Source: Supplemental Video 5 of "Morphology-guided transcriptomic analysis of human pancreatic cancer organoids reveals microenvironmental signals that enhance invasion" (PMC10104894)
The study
The authors grow organoids (clusters of tumour cells) freshly derived from surgically removed human pancreatic ductal adenocarcinomas in collagen I gel, group them by how their edges behave towards the gel, compare gene expression between groups, and test signalling molecules from the tumour surroundings. Earlier work described two patterns of entry into the gel: sharp single-cell protrusions (mesenchymal) or curvilinear multicellular projections (collective).

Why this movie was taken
It belongs to the ligand treatment assay, in which cultures received feeding medium alone (control) or with IL-6 (100 ng/mL), MMP9 (10 ng/mL), CXCL12 (100 ng/mL) or TGF-β1 (5 ng/mL); still images were taken 72 h after treatment. The caption and frames do not say which condition or patient this movie shows. It is a single greyscale panel, apparently transmitted light, with no fluorescent marker. Frame interval and total duration are not stated and no clock is printed. Scale bar 50 µm.

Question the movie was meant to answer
How do the shape and outer border of an organoid in collagen I change over time, and what form do any extensions into the gel take?

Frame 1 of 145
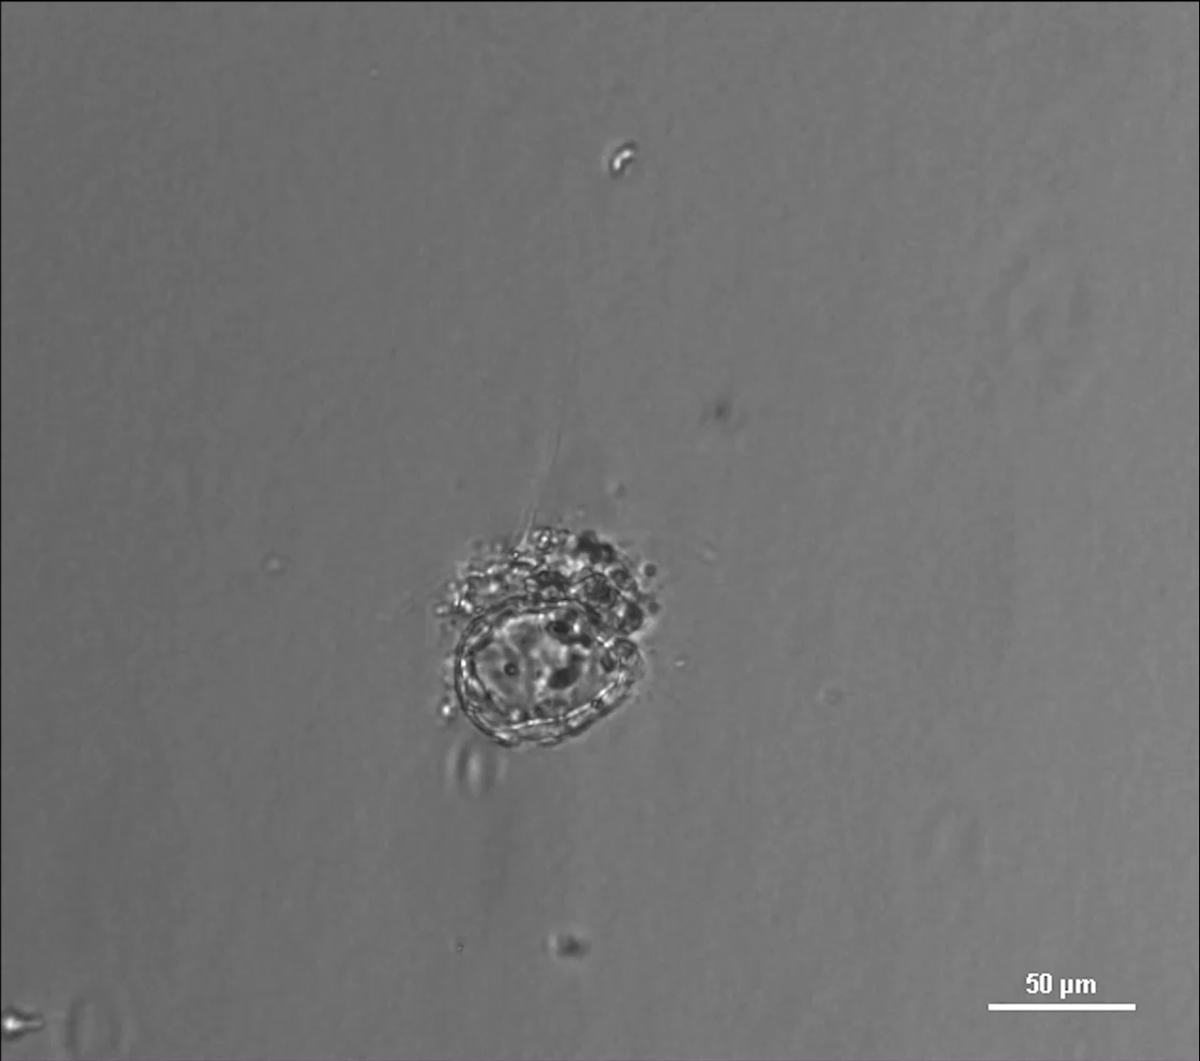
The organoid is a small cluster of human pancreatic cancer cells that still builds a duct-like structure: a thin epithelial wall, a smooth outer border and an enclosed space, probably a fluid-filled lumen, together about 60 µm across. In ductal epithelia generally, cell-cell junctions and apical-basal polarity maintain such a wall, while integrins on the basal side grip the matrix. Here the matrix is collagen I, the main fibrillar collagen of the tumour stroma, which tumour cells can pull on, remodel and enter. The experiment asks whether the border stays closed or opens into the gel, and whether cells leave as pointed single protrusions or as cohesive strands. The ligand condition is unknown, so no behaviour can be assigned to a particular signal.

At the start, most of the cyst's border is rounded, with no broad multicellular projection. Dark bodies within the lumen are probably shed or dying cells. One side carries a cap of granular, rounded material, which could be dying cells, living cells outside the wall, or both. From this cap a faint, straight thread runs roughly 60 µm into the gel; it may be a slender cell process or a collagen bundle under tension, and only its later behaviour can separate these.

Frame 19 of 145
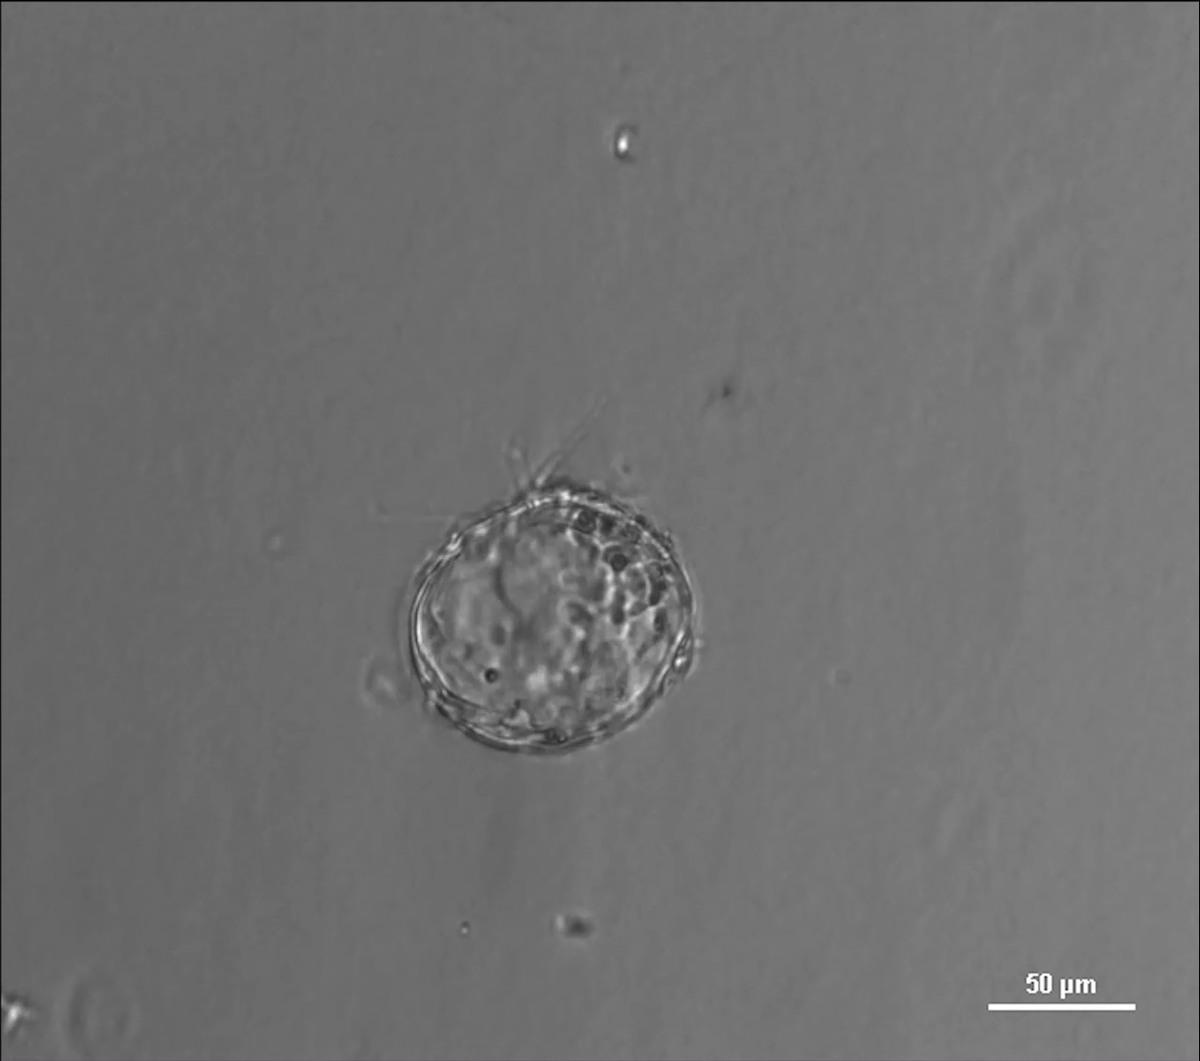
The epithelium fills its lumen twice without keeping the gain, then inflates into a nearly spherical cyst. In the first half, the lumen deepens toward the cap by more than 10 µm, from roughly 35 to 47 µm, slackens back, fills again and slackens again, leaving a thick, uneven wall opposite the cap. The outer diameter hardly shows this because the cap covers it. In the second half, growth is sustained and the cyst goes from roughly 60 to 95 µm, about a fourfold gain in volume if it is spherical, as the wall thins. Fluid filling fits best: in ductal epithelia, ion transport draws water inward and tight junctions retain it. The early setbacks suggest that the wall at first leaks or contracts. Cell division may contribute, but without a clock its share cannot be judged.

The granular cap loses its separate outline as the wall expands past it, and rounded, cobblestone-like bodies now lie within the border on that side. Some cap cells may have joined the epithelium, or the cyst may simply have spread over or beneath them.

The first thread holds its place through the early pulses, then fades. Several fine, straight threads now radiate from the former cap side, differently angled from it. They could be cell processes or collagen strands displaced by the swelling; no multicellular projection has formed.

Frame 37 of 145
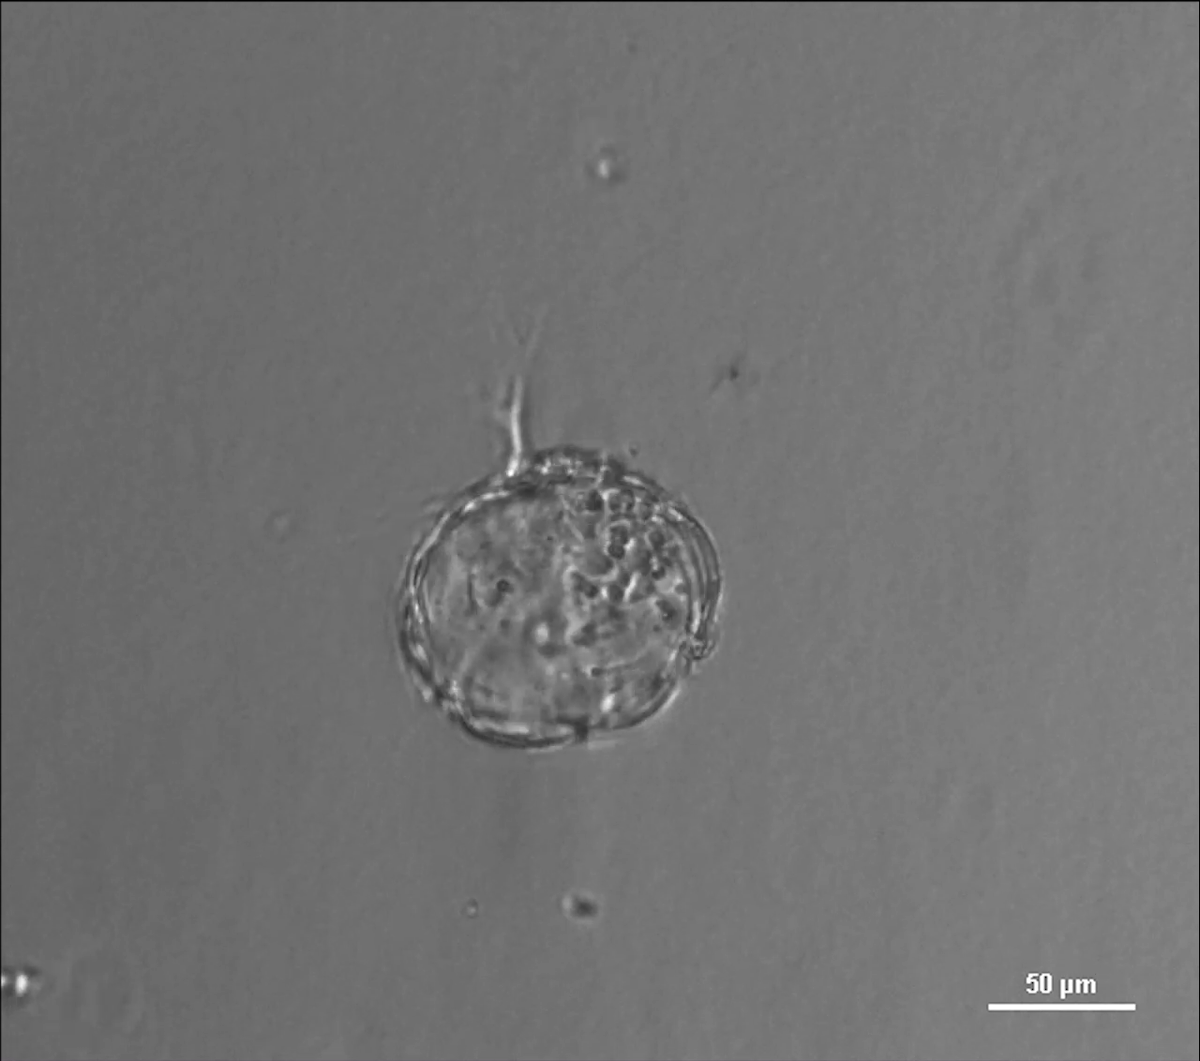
The epithelium now extends a branching process into the collagen while the cyst's volume rises and falls. On the former cap side, the short threads give way to one stalk that lengthens mostly through the middle of the interval, thickens at its base, then forks, reaching about 55 µm. Another set of threads on the neighbouring flank splays, lengthens and largely withdraws. Such extension, branching and retraction favour living cell processes over passive collagen strands, at least for these threads. The cytoskeleton behind them is not visible: actin may drive them, but in TGF-β-treated carcinoma lines in collagen gel similar protrusions rested mainly on microtubules (PMC3534040). Integrin grip on collagen is likely either way. The form is slender and pointed, closer to the single-cell pattern, but no cell body has left the wall.

The cyst briefly shrinks and becomes angular, refills to about 110 µm, then slackens slightly, with a new notch and kink in its wall. Fluid escaping through a transient leak, followed by renewed secretion, could explain this; wall contraction is an alternative. The epithelium still looks continuous, so the stalk grows without general breakdown of the wall.

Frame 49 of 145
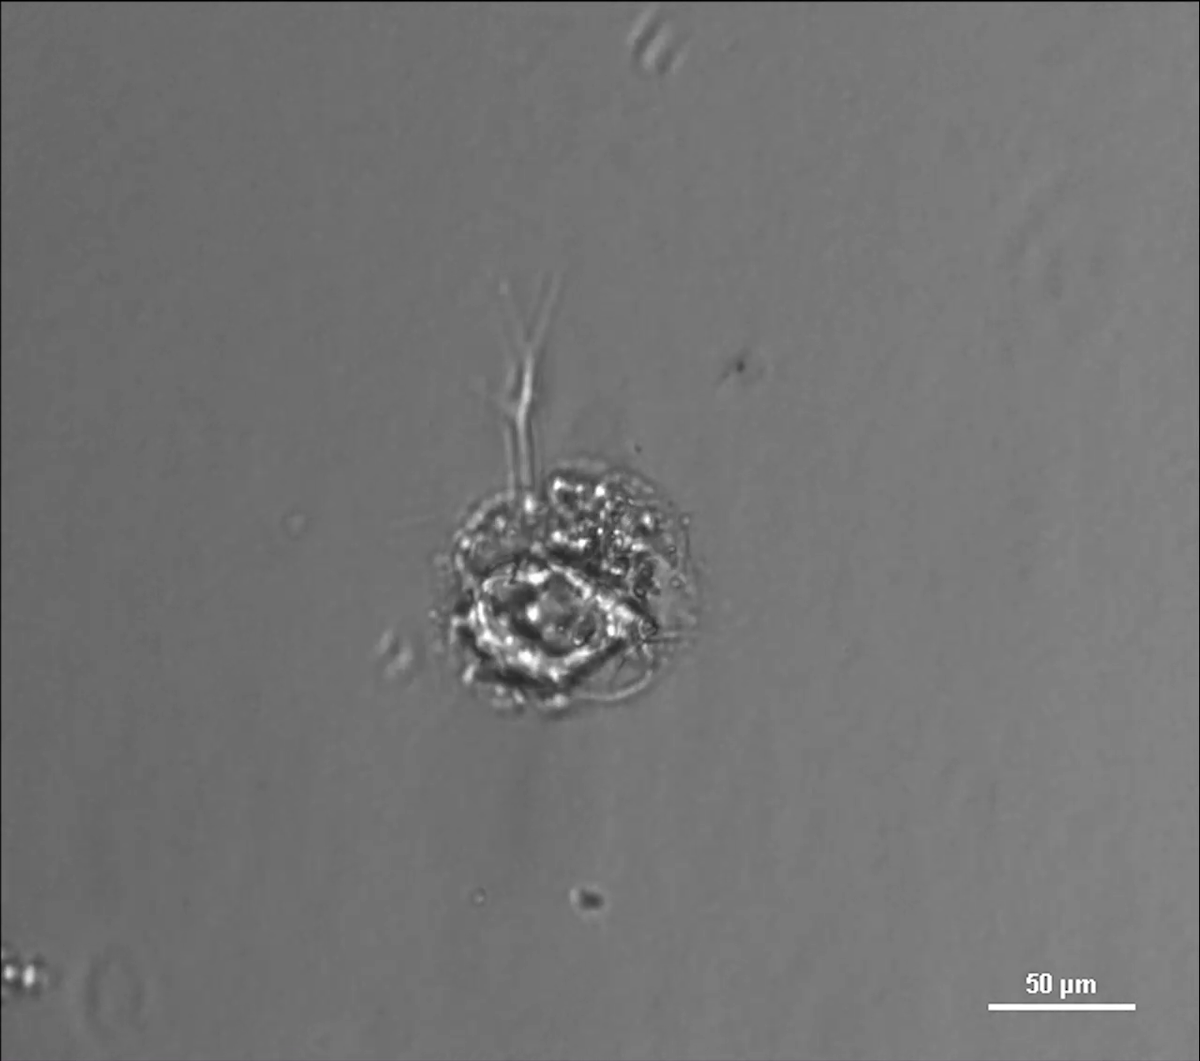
The cyst deflates, leaving a smaller, thicker-walled ring. It holds its full size of about 110 µm at first, then loses much of its volume quickly, partly refills, and shrinks again to an angular ring roughly 65 by 50 µm. A drop, brief rebound and second drop fit a wall that leaks, partly reseals and leaks again, though no breach is visible; recoil and actomyosin contraction would then bunch the stretched cells into the thicker, rougher wall.

The granular cap reappears outside the ring, so many of its cells or remnants probably never joined the lumen-facing epithelium, contrary to one possibility raised earlier. Blebbed, granular material and a thin curved film now lie around the ring, perhaps loosened cells, debris or matrix left behind; cell death cannot be excluded.

The stalk persists through the collapse. Its base follows the retreating border and splits into parallel strands, while its forked tips advance slightly, taking it to nearly 80 µm. It is evidently anchored in the collagen and does not depend on lumen pressure.

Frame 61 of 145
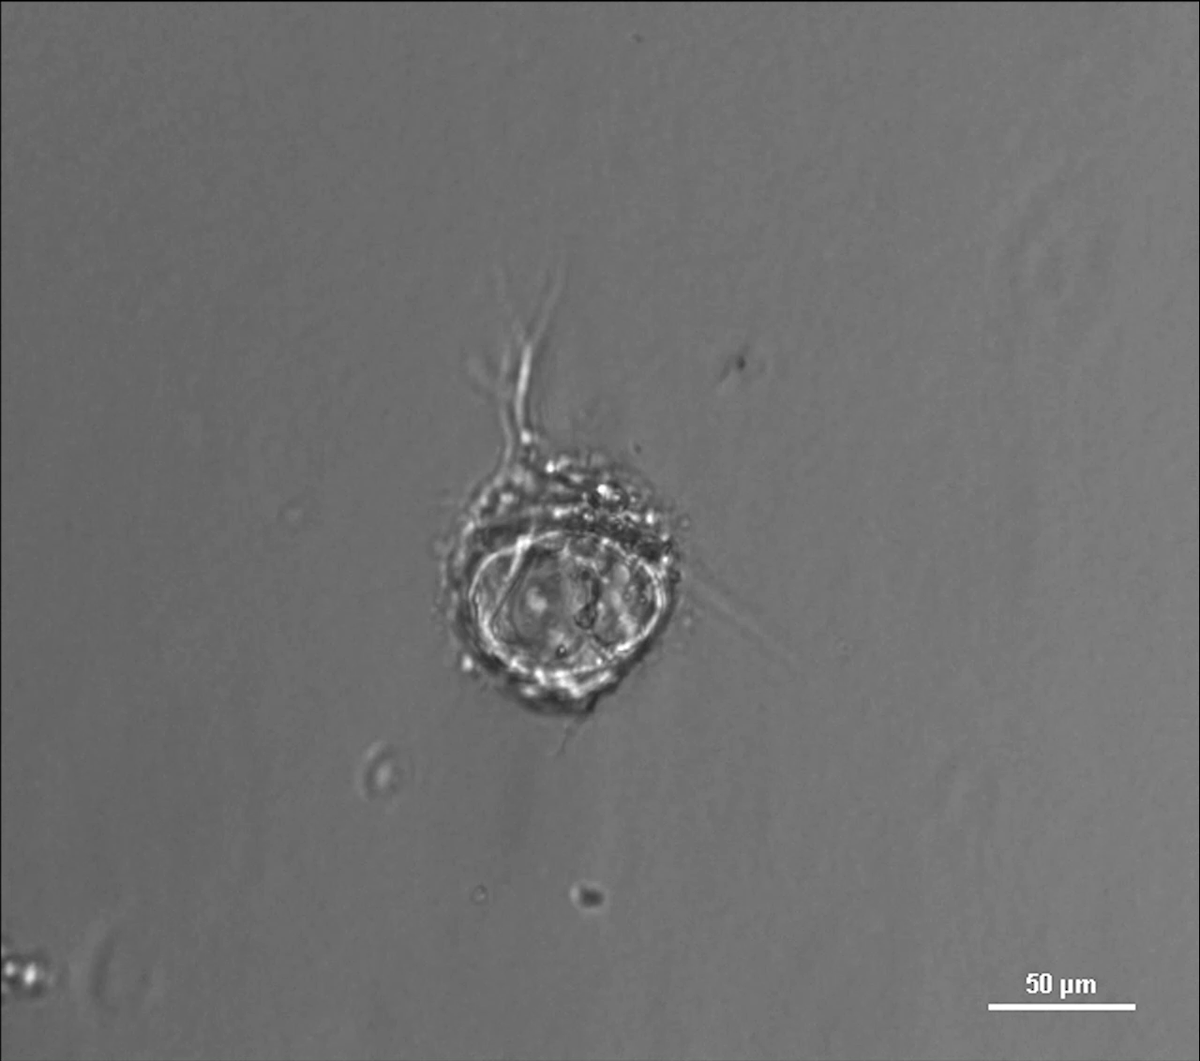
The cyst is refilling, so its epithelium survived the collapse and can still seal and probably secrete. The wall first rounds up modestly, fluctuates and flattens again, then quickly expands near the end, widening the lumen from roughly 40 by 27 to 65 by 50 µm. This supports the earlier leak-and-reseal idea, though relaxation of wall contraction could contribute. The wall mostly re-expands within the space left by the larger cyst, pressing the granular cap into a thin band and covering the area where the curved film lay. The cap thus remains a separate layer, and its viability is unclear.

The stalk's forked tips barely move, so its shorter visible length of about 65 µm mainly reflects the border pushing back over its base. On another flank, the wall is temporarily drawn to a spiked corner, suggesting local anchorage or traction; the corner smooths as the cyst refills. Faint threads nearby now reach about 50 µm, and a short spike appears on the far side from the stalk. Extensions remain slender, with no cohesive strand.

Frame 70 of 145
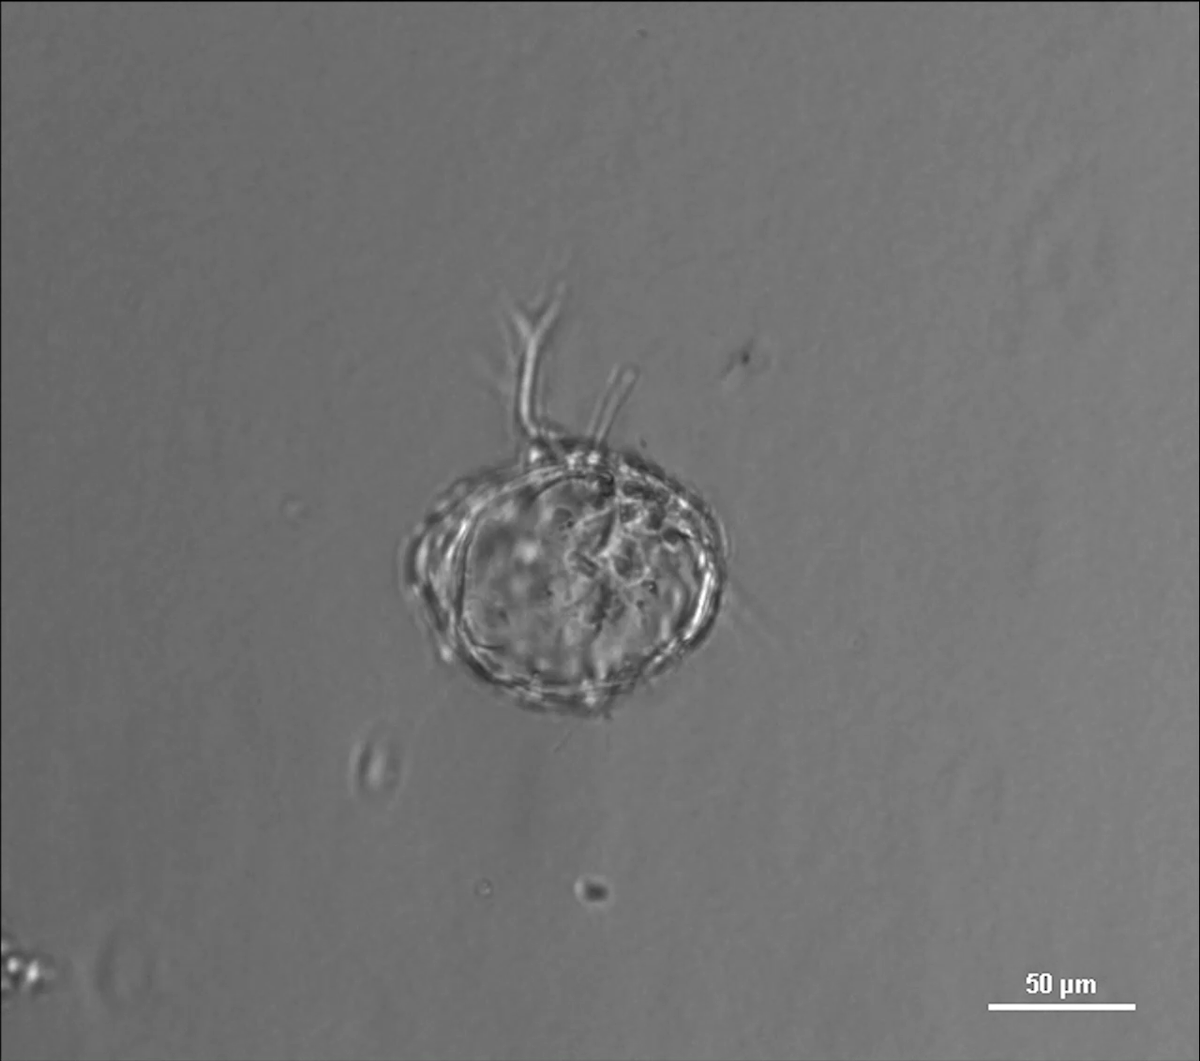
The epithelium keeps refilling its lumen and starts a second process into the collagen. After a pause, the lumen widens in two quick steps, then more slowly, from about 65 by 50 to 90 by 77 µm, roughly a threefold volume gain if depth scales alike. Return to near its former size again fits resealing and secretion, and the bunched wall stretches thin.

The outer border spreads mostly sideways; toward the stalk it hardly moves, so the wall presses the cap into a rim. Cobblestone-like bodies reappear within the cyst outline there, as in the first inflation, favouring cap cells spread over or beneath the lumen rather than joining it. A layered crescent on one flank may be a wall fold or cells outside it.

Beside the stalk, a slender pair of parallel lines, either two processes or the edges of one, lengthens to about 25 µm. The stalk's fork holds its place. The far-side spike lengthens, then largely fades. No cohesive strand forms.

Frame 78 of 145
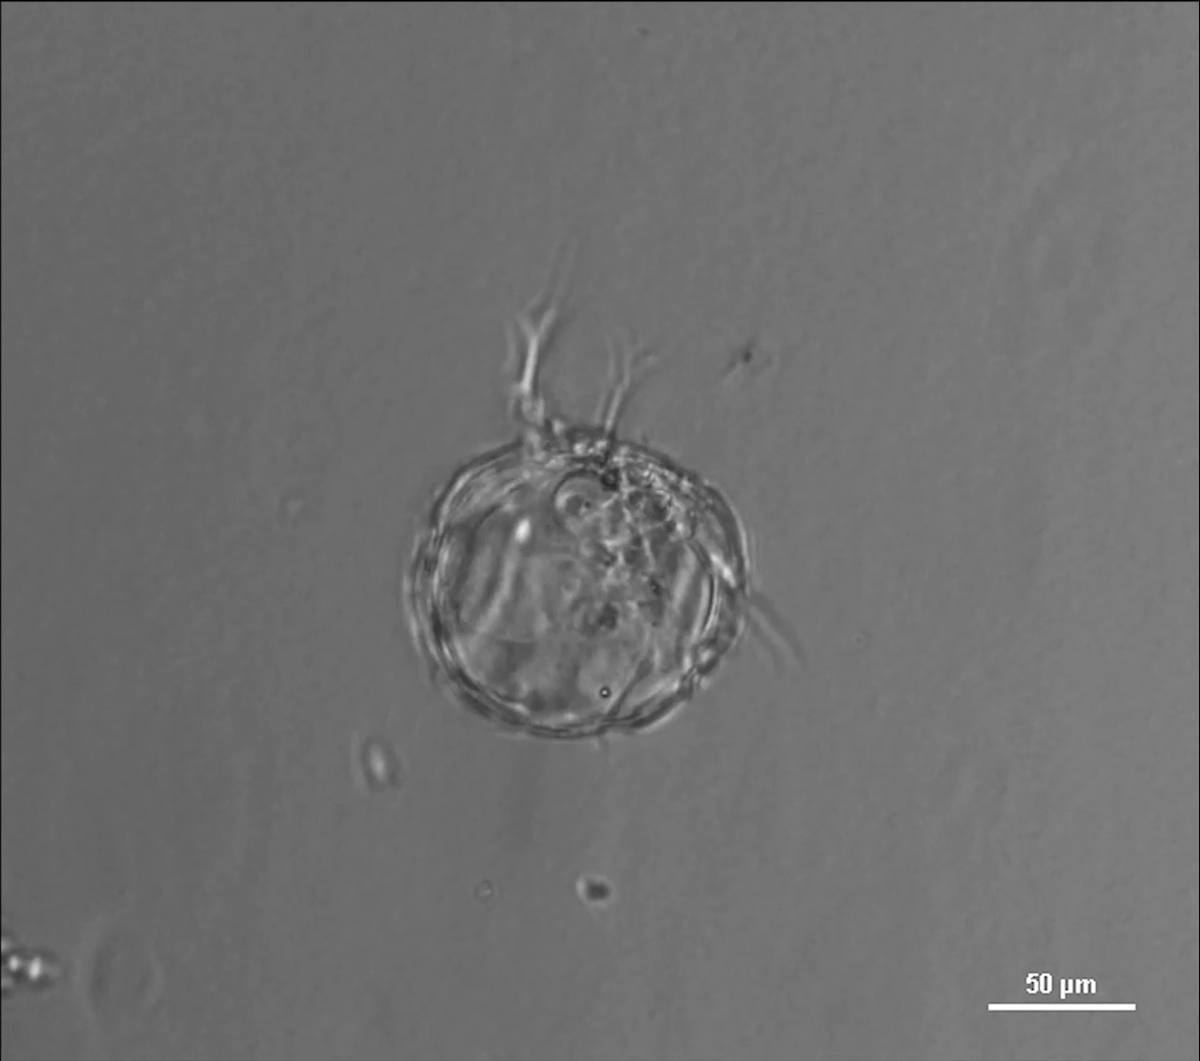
The cyst keeps refilling, but more slowly, and now mostly rounds out. Its outer border grows gradually from roughly 110 by 94 to 115 by 104 µm, and the flat stretch of wall on the flank away from the stalk bulges outward. This fits continued secretion raising lumen pressure until tension evens out around the wall. The layered crescent flattens into a thin, double-contoured rim, which favours slack, folded epithelium over a separate clump of cells, although a focus shift may contribute.

The newer process beside the stalk lengthens slightly to about 30 µm, and its tips splay late, making a small fork like the stalk's, which suggests active branching in the collagen. The stalk keeps its fork position while a faint filament reaches further from one tip. A pair of fine lines on the side flank becomes clearer, reaching nearly 30 µm where faint threads already ran during the collapse; this may be a third process. All remain slender, and no cell body leaves the wall.

